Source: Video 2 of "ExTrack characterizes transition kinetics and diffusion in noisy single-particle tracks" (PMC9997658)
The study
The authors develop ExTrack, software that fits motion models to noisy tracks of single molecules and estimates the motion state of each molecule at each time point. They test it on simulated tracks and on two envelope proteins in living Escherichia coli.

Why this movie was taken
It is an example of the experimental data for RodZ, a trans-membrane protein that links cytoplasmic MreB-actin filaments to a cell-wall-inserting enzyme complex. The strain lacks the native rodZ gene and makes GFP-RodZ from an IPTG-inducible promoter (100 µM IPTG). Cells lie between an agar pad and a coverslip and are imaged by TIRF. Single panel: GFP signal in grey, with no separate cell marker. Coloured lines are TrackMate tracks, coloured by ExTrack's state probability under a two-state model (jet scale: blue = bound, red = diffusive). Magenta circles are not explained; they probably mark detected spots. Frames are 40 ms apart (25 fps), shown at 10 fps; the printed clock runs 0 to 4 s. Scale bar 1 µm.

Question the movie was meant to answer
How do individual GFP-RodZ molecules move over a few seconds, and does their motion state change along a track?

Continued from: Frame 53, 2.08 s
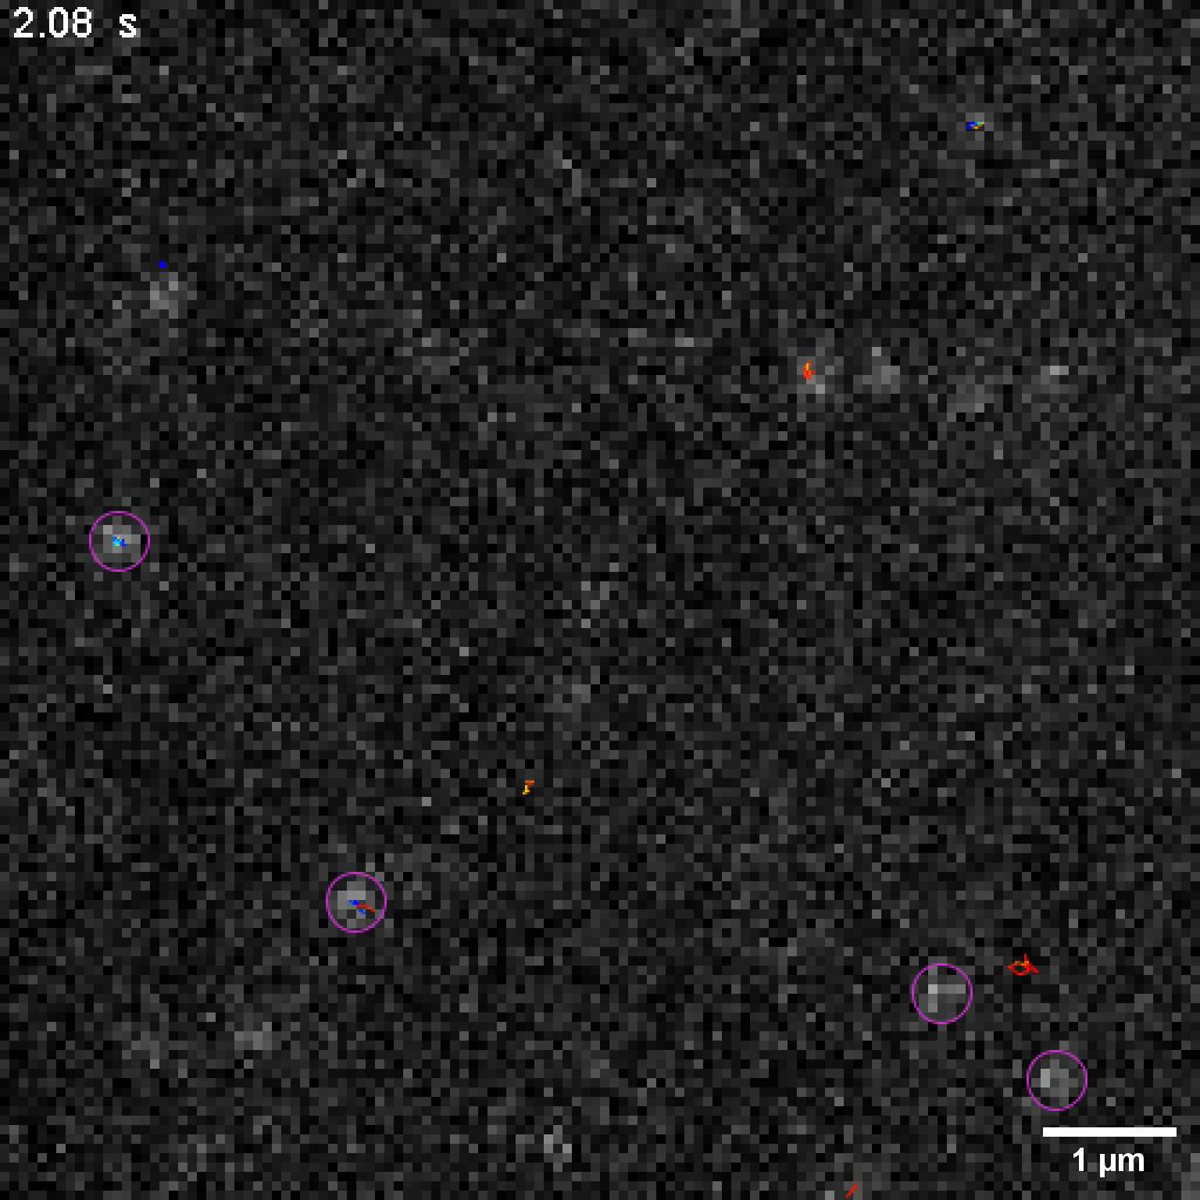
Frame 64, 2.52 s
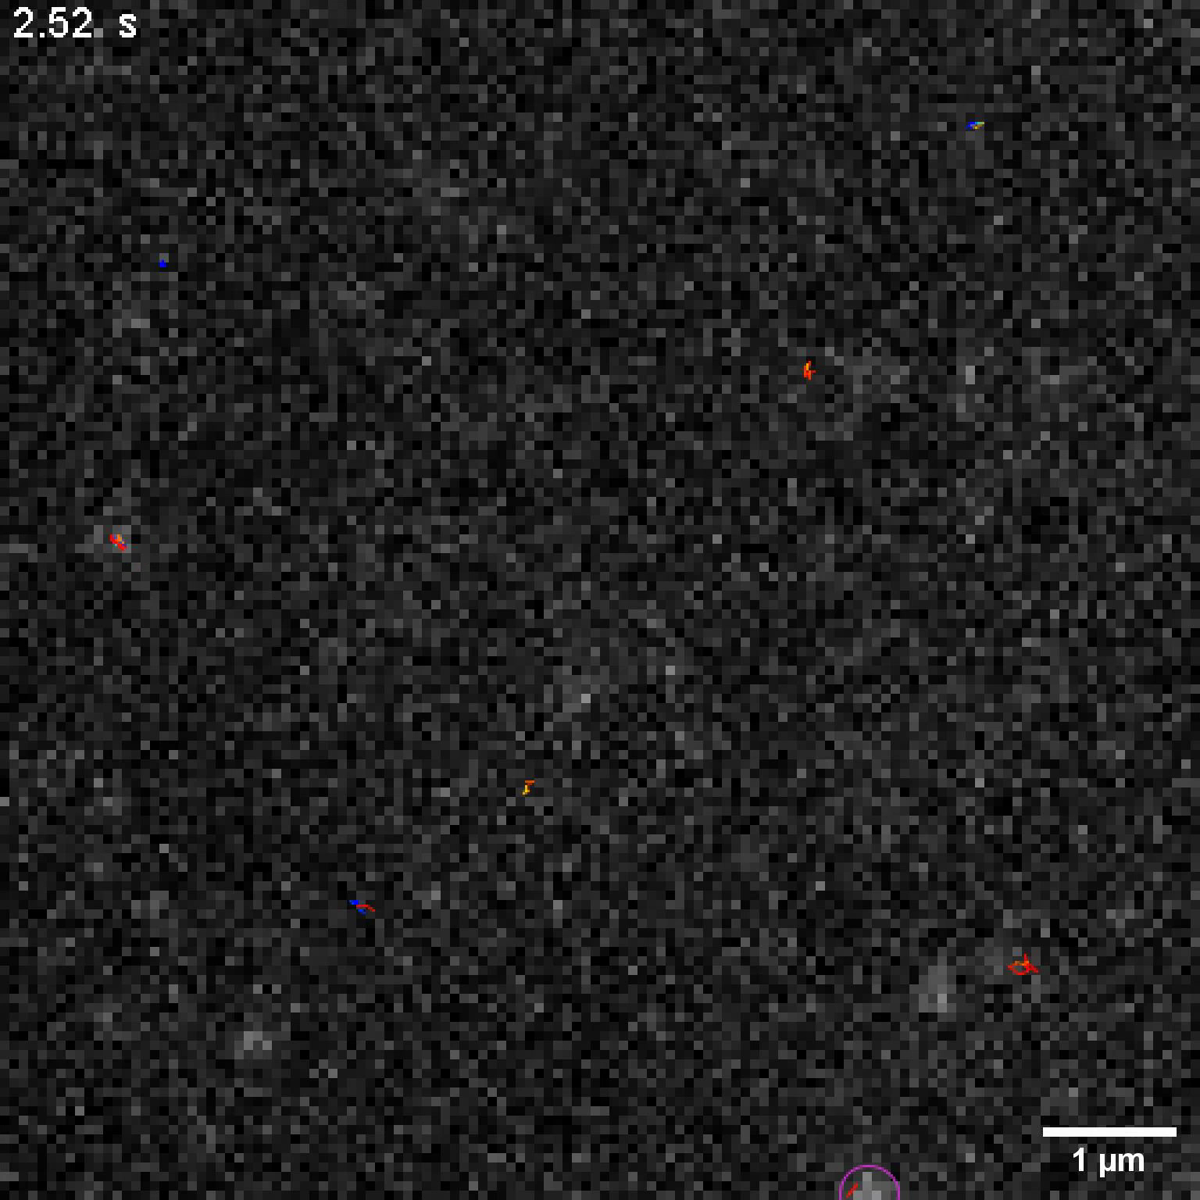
The left RodZ molecule, long the steadiest, now shows the clearest sign of loosening. It moves back and forth by about 100-150 nm between 2.16 and 2.32 s, and its newest track has become diffusive-scored. Yet it settles back near the same site by 2.44 s and remains faintly visible there at 2.52 s. It may have been partly released while still tethered or confined, but localization error or a second RodZ could mimic this. Full escape is not supported.

The lower-left RodZ vanished by 2.16 s, shortly after a steady, mostly bound-scored track, flashed faintly in place at 2.20 s, then stayed dark. This longer darkness makes bleaching likelier than before, though release remains possible.

Near the upper-left site, a spot is detected once at 2.12 s, about 0.2-0.25 µm from where the first molecule was held. A RodZ is therefore present close by, and the early loss there need not have been bleaching.

At lower right, signal reappeared at 2.44 s within about 0.2 µm of the diffusive-scored molecule's old track, weakening the case for its escape. Its neighbour's site was lit at 2.36 and 2.52 s. These sites probably hold flickering molecules rather than one travelling between them.

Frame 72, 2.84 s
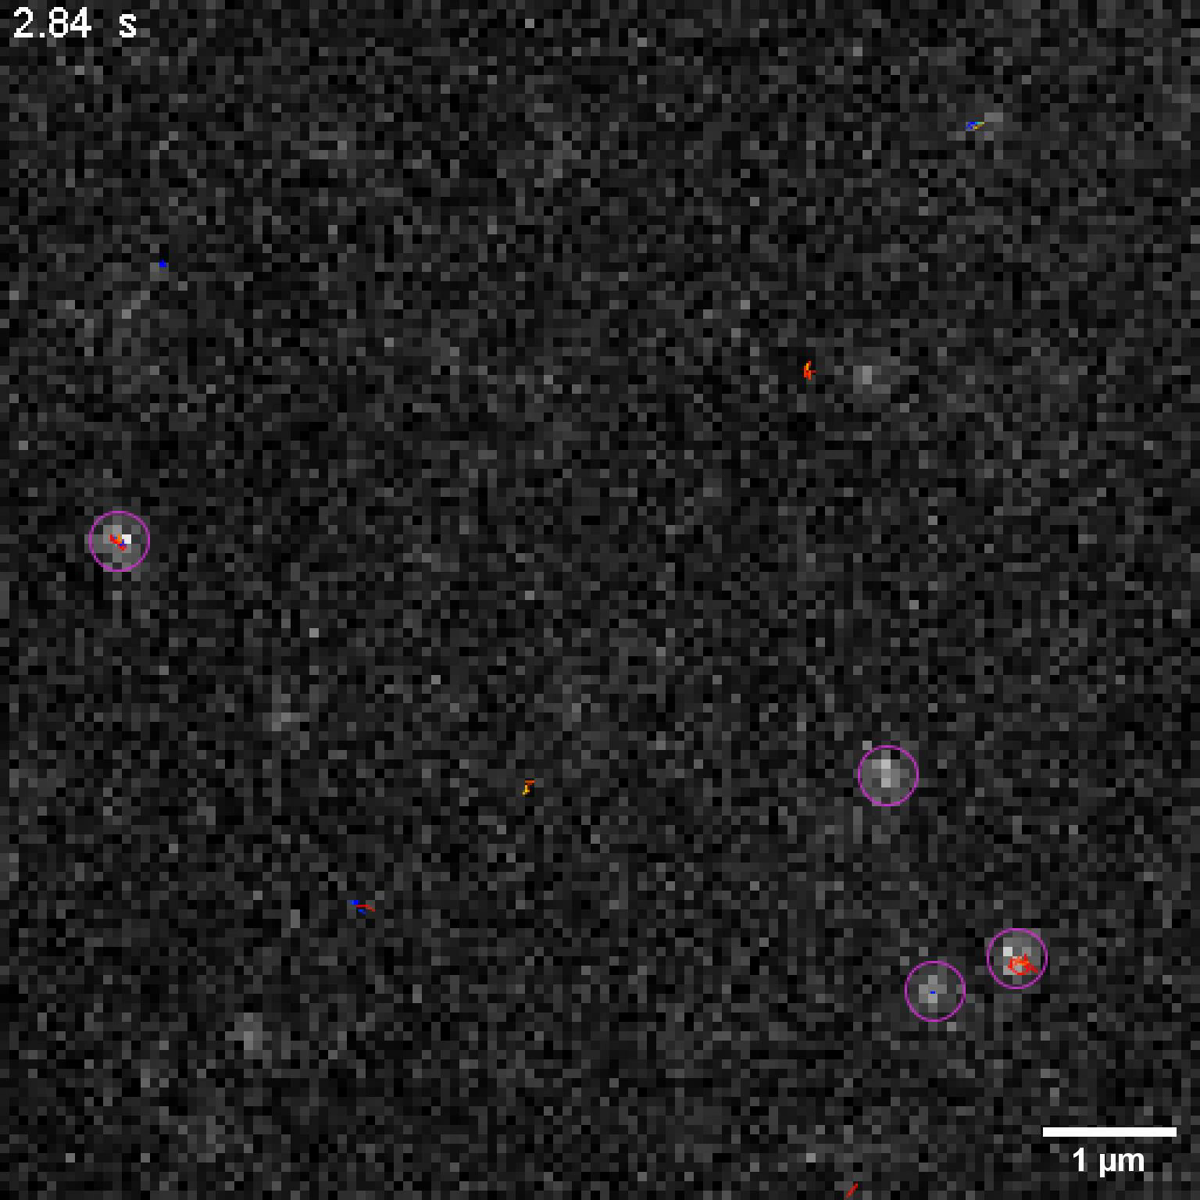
A RodZ is active again at the lower-right molecule's place, after signal there was at background for most of 1.8-2.4 s. It is detected from 2.60 s, dims at 2.68 s, then shines again within about 0.1 µm of the old track. It is probably the same molecule recovering, though another RodZ could have entered. The path stays mostly diffusive-scored but compact, as expected for slow diffusion, a loose tether or a small membrane patch. Its neighbour is lit alongside it and has a first, very short bound-scored track, moving only a few tens of nanometres over three detections. That suggests firmer holding, perhaps in a MreB-wall-synthesis complex, but so short a track is weak evidence.

The left RodZ stays within about 50 nm of its site through a dim frame at 2.68 s, so the loosening seen near 2.2 s did not become release.

A molecule newly detected above the pair was faintly present nearby since about 2.60 s, so it probably emerged from dimness rather than diffusing in. The lower-left RodZ is still dark after about 0.6 s, further favouring bleaching without excluding release.

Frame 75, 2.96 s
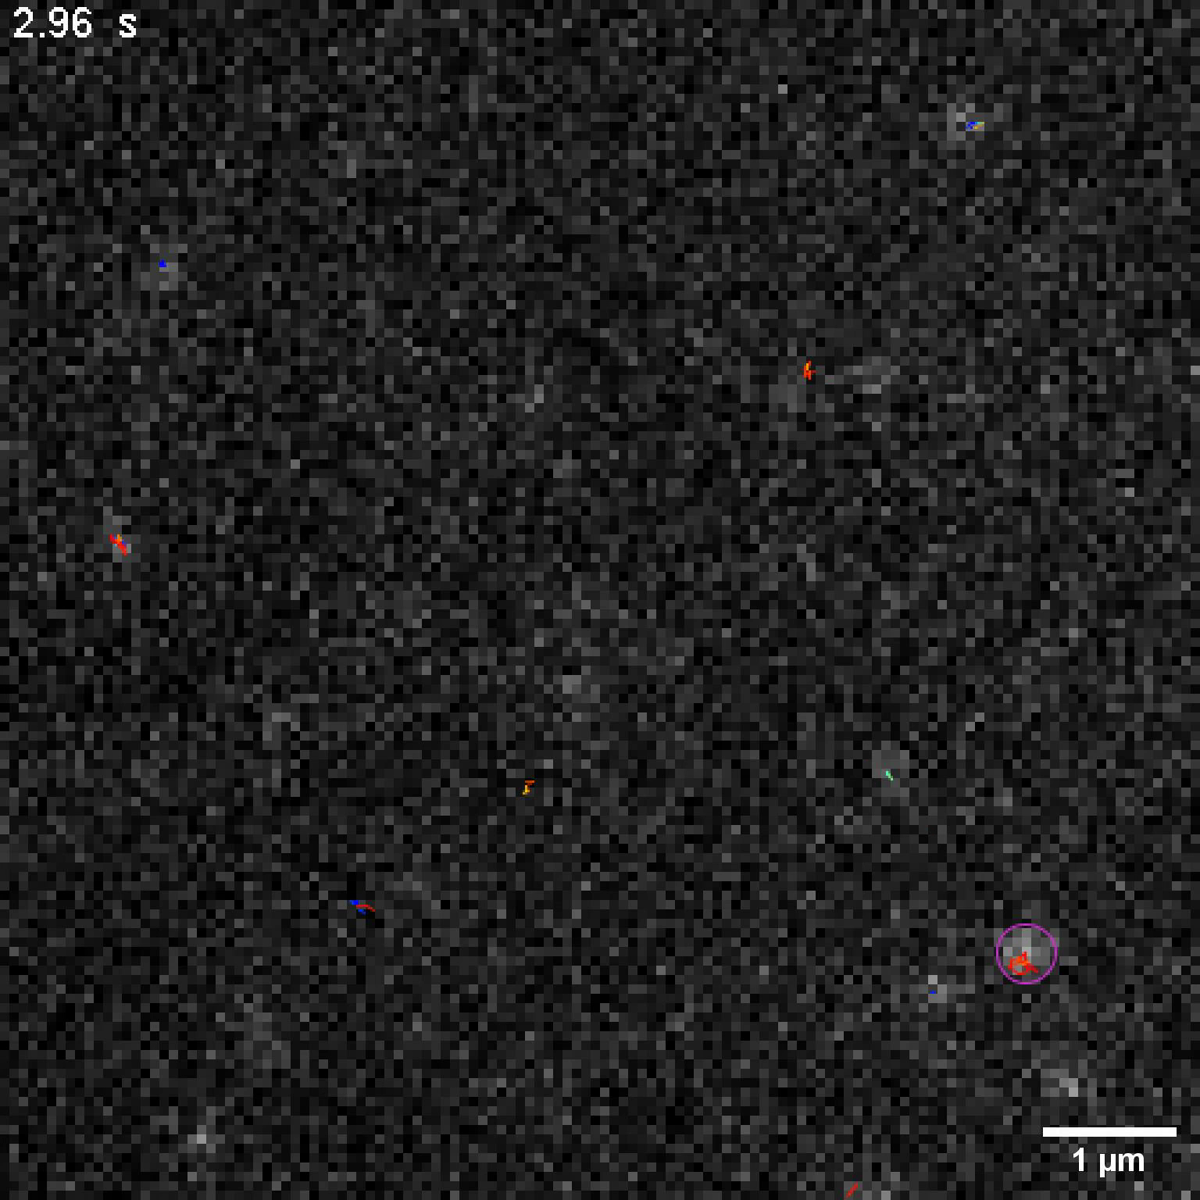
The left RodZ makes one more brief excursion but is still held locally. It lies about 100 nm away at 2.88 s, is most of the way back by 2.92 s, and remains faintly visible at its site at 2.96 s. Its latest track is now mostly diffusive-scored, but one displaced position among many steady ones could be a short flexing on a tether or localization error, and it does not show release.

The lower-right RodZ likewise stays in its compact, diffusive-scored area. Its neighbour is nearly dark at 2.88 and 2.92 s, then reappears in place, favouring blinking over release. The molecule above them moves only about 60 nm and scores between bound and diffusive. Three detections cannot settle its state, and it has dimmed rather than left.

Signal also returns at the upper-right molecule's site from 2.92 s, after long weak or dark periods, so permanent bleaching or lasting release is unlikely there unless another RodZ took the site. Faint signal near the upper-left molecule's old site likewise weakens my view that it bleached by 0.60 s, although another RodZ could be there. The spot detected at lower left at 2.92 s was already visible nearby, so it did not just arrive.

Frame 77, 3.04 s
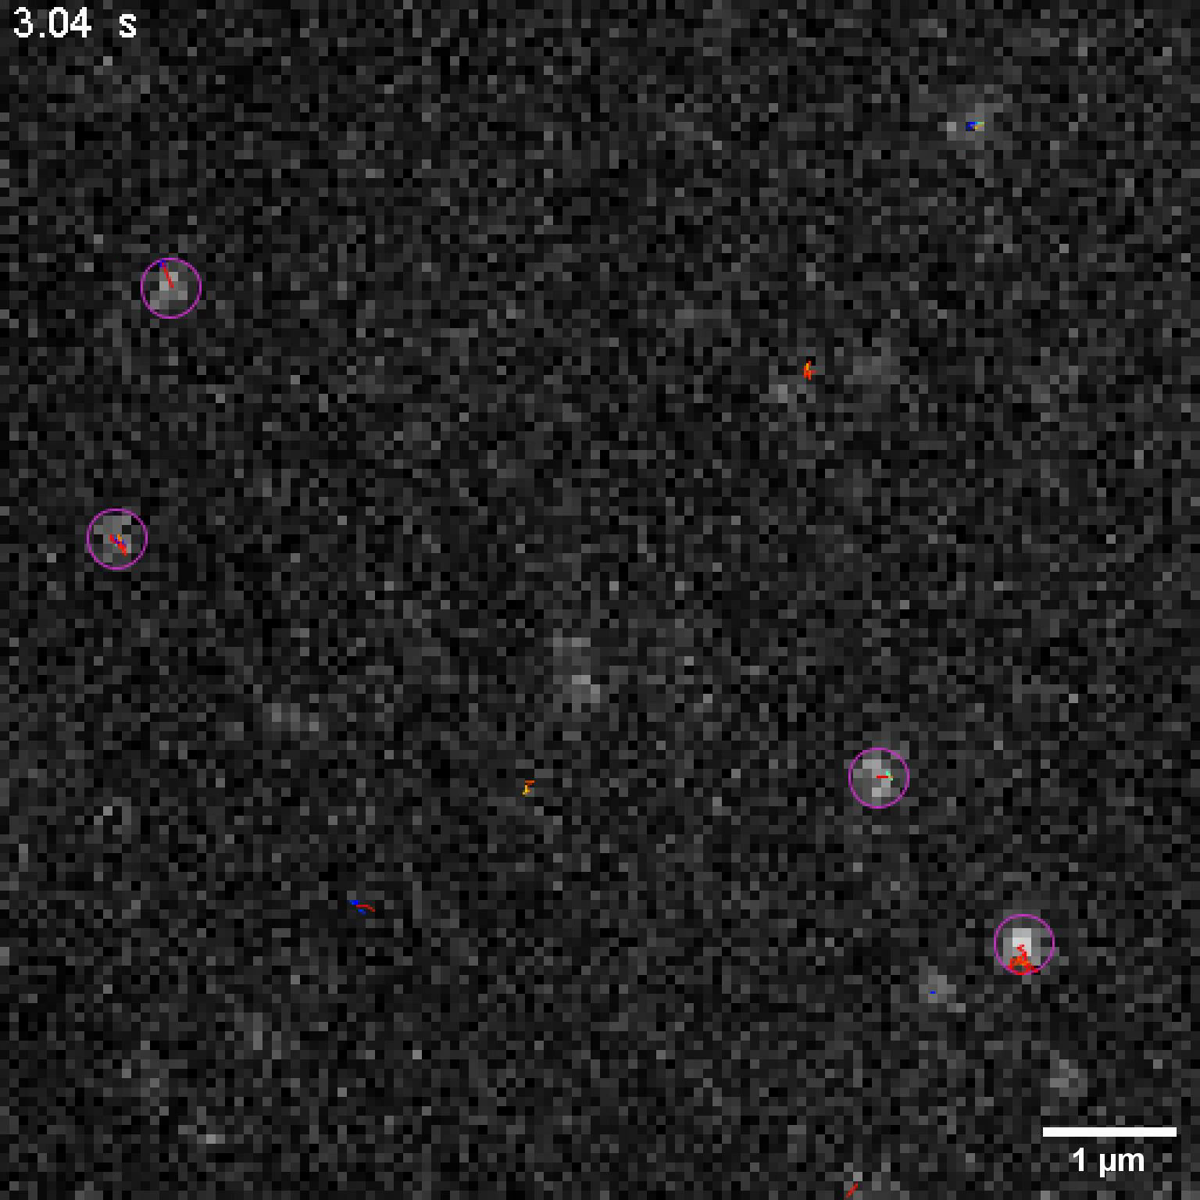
A RodZ molecule at the upper-left site shifts locally. It was detected at 3.00 s almost on the old bound-scored position, and by 3.04 s it had moved about 0.2 µm, a step scored diffusive. This could be release from an anchoring complex, probably a MreB-wall-synthesis one. However, it lands within about 0.1 µm of the spot detected at 2.12 s, so it may instead be one RodZ hopping between two nearby places, or a second RodZ lighting up there. Its return to the old position further weakens my early bleaching view.

The left RodZ contrasts with it: detected again in both frames, it holds within about 20-30 nm, so its recent excursion was not escape. The molecule above the lower-right pair shifts about 0.1 µm and now scores diffusive, making it locally mobile rather than firmly held. The lower-right RodZ brightens and sits at the edge of its old area, about 70 nm on from 2.96 s. That modest shift still fits a loose tether, confinement or slow diffusion, and its neighbour stays faint in place.

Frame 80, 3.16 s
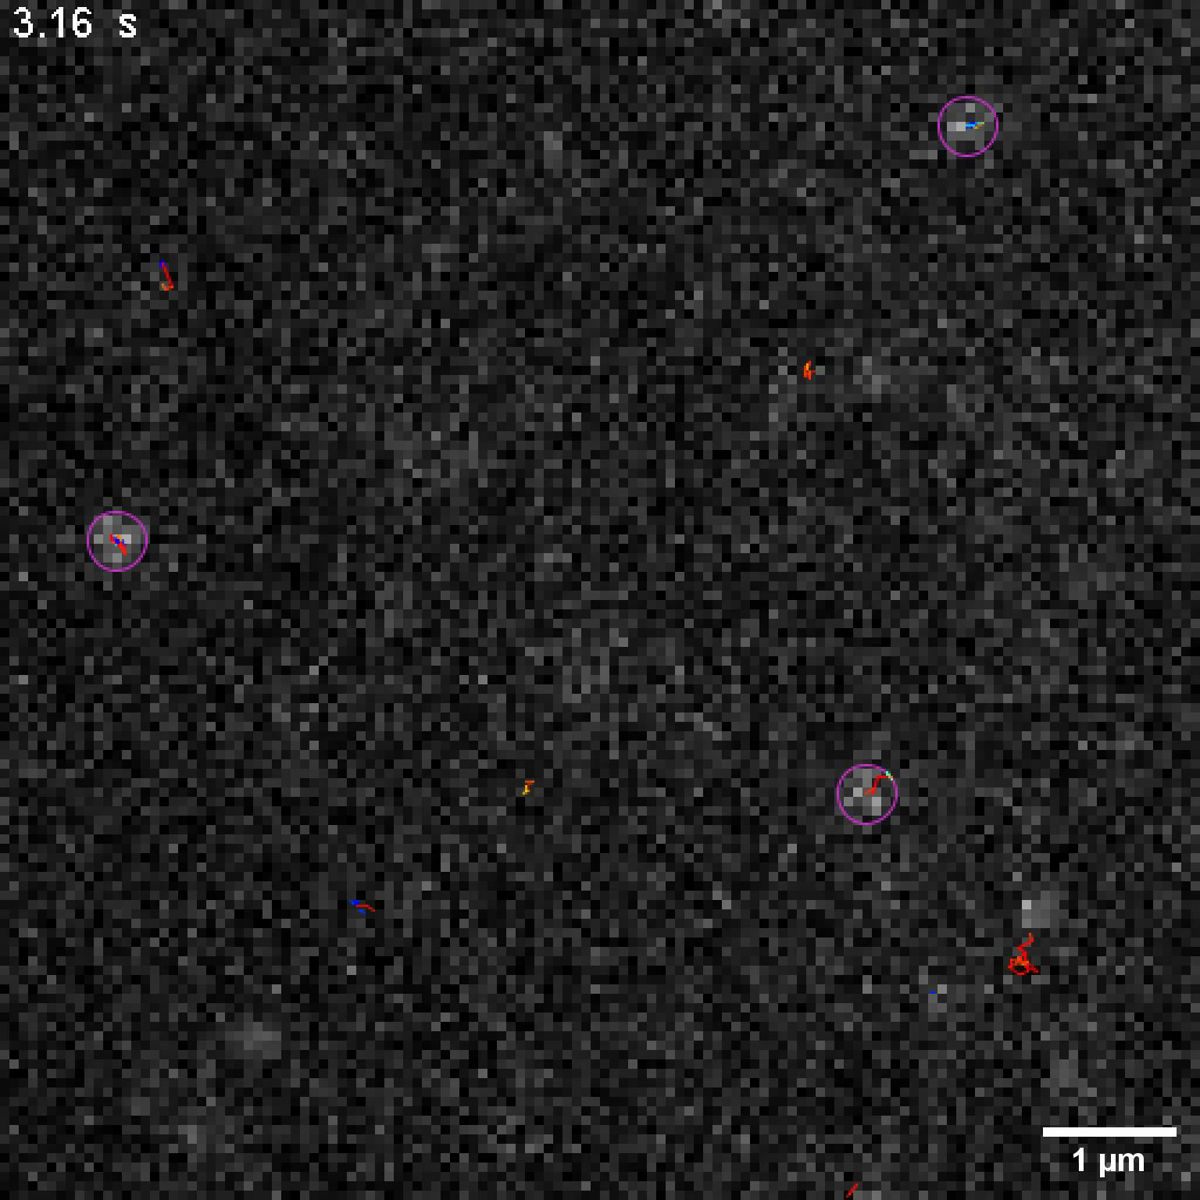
The lower-right RodZ is moving out of the area where it seemed confined, so my tether or small-patch reading was probably too restrictive. It advances through 3.12 s, and at 3.16 s a dimmer, undetected spot, probably the same molecule, lies about 0.2 µm farther on, roughly 0.4 µm from the middle of the old track. That is far too quick for MreB-linked drift. Since 2.60 s its displacement has grown steadily with time, as expected for diffusion at about 0.02 µm²/s, so it may have been slowly diffusing all along. The molecule above the pair also keeps wandering, diffusive-scored and about 0.2 µm from its start.

The upper-left RodZ did not continue its shift. It stayed within about 50-60 nm until 3.12 s, then vanished, so its step may have been brief movement between holding sites or localization error; bleaching, blinking or faster motion could explain the loss.

By contrast, the left RodZ holds within about 30 nm, and the upper-right one, redetected at 3.12 s after about 2.4 s without detection, lies within about 30 nm of its 0.72 s position, mostly bound-scored. Both fit anchoring.

